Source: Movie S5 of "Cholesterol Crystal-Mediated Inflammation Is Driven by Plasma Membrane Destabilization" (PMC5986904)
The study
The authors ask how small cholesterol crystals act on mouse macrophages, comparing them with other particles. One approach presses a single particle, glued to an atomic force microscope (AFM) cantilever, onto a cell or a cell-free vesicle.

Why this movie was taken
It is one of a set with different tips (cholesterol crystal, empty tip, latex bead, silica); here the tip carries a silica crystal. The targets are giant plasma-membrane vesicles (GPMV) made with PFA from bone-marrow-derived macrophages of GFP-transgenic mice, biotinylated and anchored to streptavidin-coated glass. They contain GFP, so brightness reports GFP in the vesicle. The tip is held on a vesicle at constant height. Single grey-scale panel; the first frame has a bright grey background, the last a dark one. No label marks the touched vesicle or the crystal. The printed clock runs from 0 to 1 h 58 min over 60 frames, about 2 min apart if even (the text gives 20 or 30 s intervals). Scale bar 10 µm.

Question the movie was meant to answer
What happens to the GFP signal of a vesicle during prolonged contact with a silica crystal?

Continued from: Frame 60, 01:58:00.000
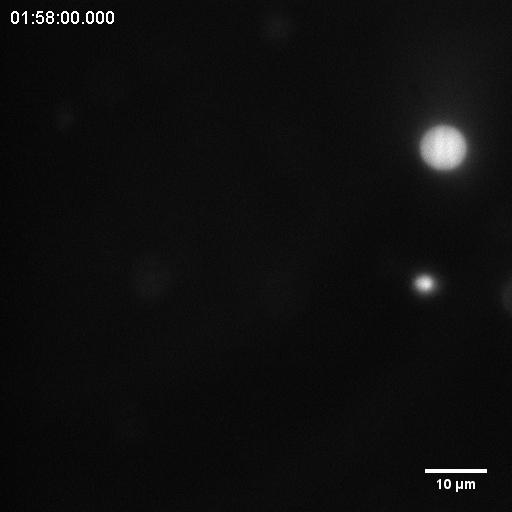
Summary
Giant plasma-membrane vesicles from macrophages enclose GFP behind a native-like membrane, but should lack the actin cortex and active repair of a living cell. Any lasting opening wide enough for GFP should let it diffuse out irreversibly, dimming the vesicle. At 0 min, transmitted light shows a GFP-filled vesicle beneath the cantilever, close behind its apex and the probable target, and a smaller one clear of it. From the 2-minute baseline to 1 h 58 min, the target stays round, about 7 µm wide, evenly filled and anchored in place. Its GFP signal fluctuates by about 2% without a sustained fall. The smaller vesicle, under 3 µm wide, also stays filled; its centre dims and recovers several times, probably through focus changes or rocking, while its average drifts down by about 13–15%. Slow focus drift, slight bleaching or a slow leak could explain that fall, which the target does not share. The target membrane therefore probably had no lasting protein-sized hole, or its lipids resealed brief ones before much GFP escaped. PFA-crosslinked GFP could hide some leakage, but in the companion cholesterol-crystal movie a vesicle loses at least 70% of its signal within 30 s, so most of its GFP was free.

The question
The vesicle beneath the cantilever keeps its GFP, with no detectable sustained loss over nearly two hours. The GFP frames at 42 min, 1 h 02 min, 1 h 22 min and 1 h 58 min show this, alongside a GFP-filled untouched vesicle. The 0-minute frame places the target under the cantilever, but its saturation and transmitted light make it unsuitable as a brightness baseline. A steady glow toward the cantilever's body suggests that the tip assembly stayed in place.

The movie answers the question only partly. GFP retention is clear, and the abrupt loss under the cholesterol crystal shows that this readout can catch a rupture, but silica contact, its duration and force come from the protocol, and this is one vesicle. A small loss, ion-sized defects or leakage masked by fixed GFP remain possible. It doesn't show that silica is harmless to living macrophages.

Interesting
1. Much fainter round bodies persist among the bright vesicles. Several dim at their centres by about 10–30%, and one blurs and spreads, which fits slow focus drift, though slight bleaching or leakage could contribute. They may have leaked GFP during preparation, started with little, or lie out of focus. I am unsure which. A membrane dye, focal stacks and dextrans of different sizes added outside would separate these possibilities.

2. A dark body about 1.5 µm wide adjoins the smaller vesicle at 0 min, with no clear GFP counterpart later. It could be debris, a GFP-poor vesicle or an optical effect; confidence in any reading is low. Paired transmitted-light and membrane-dye images at several focal planes would help.

3. The target's outline and size stay constant for nearly two hours, which I see with good confidence. This could reflect a stable osmotic balance or a membrane stiffened by PFA; I am unsure which. Mild osmotic shifts with micropipette aspiration would test this, in vesicles made with and without PFA. Photobleaching part of the interior would separately test whether the GFP is free.

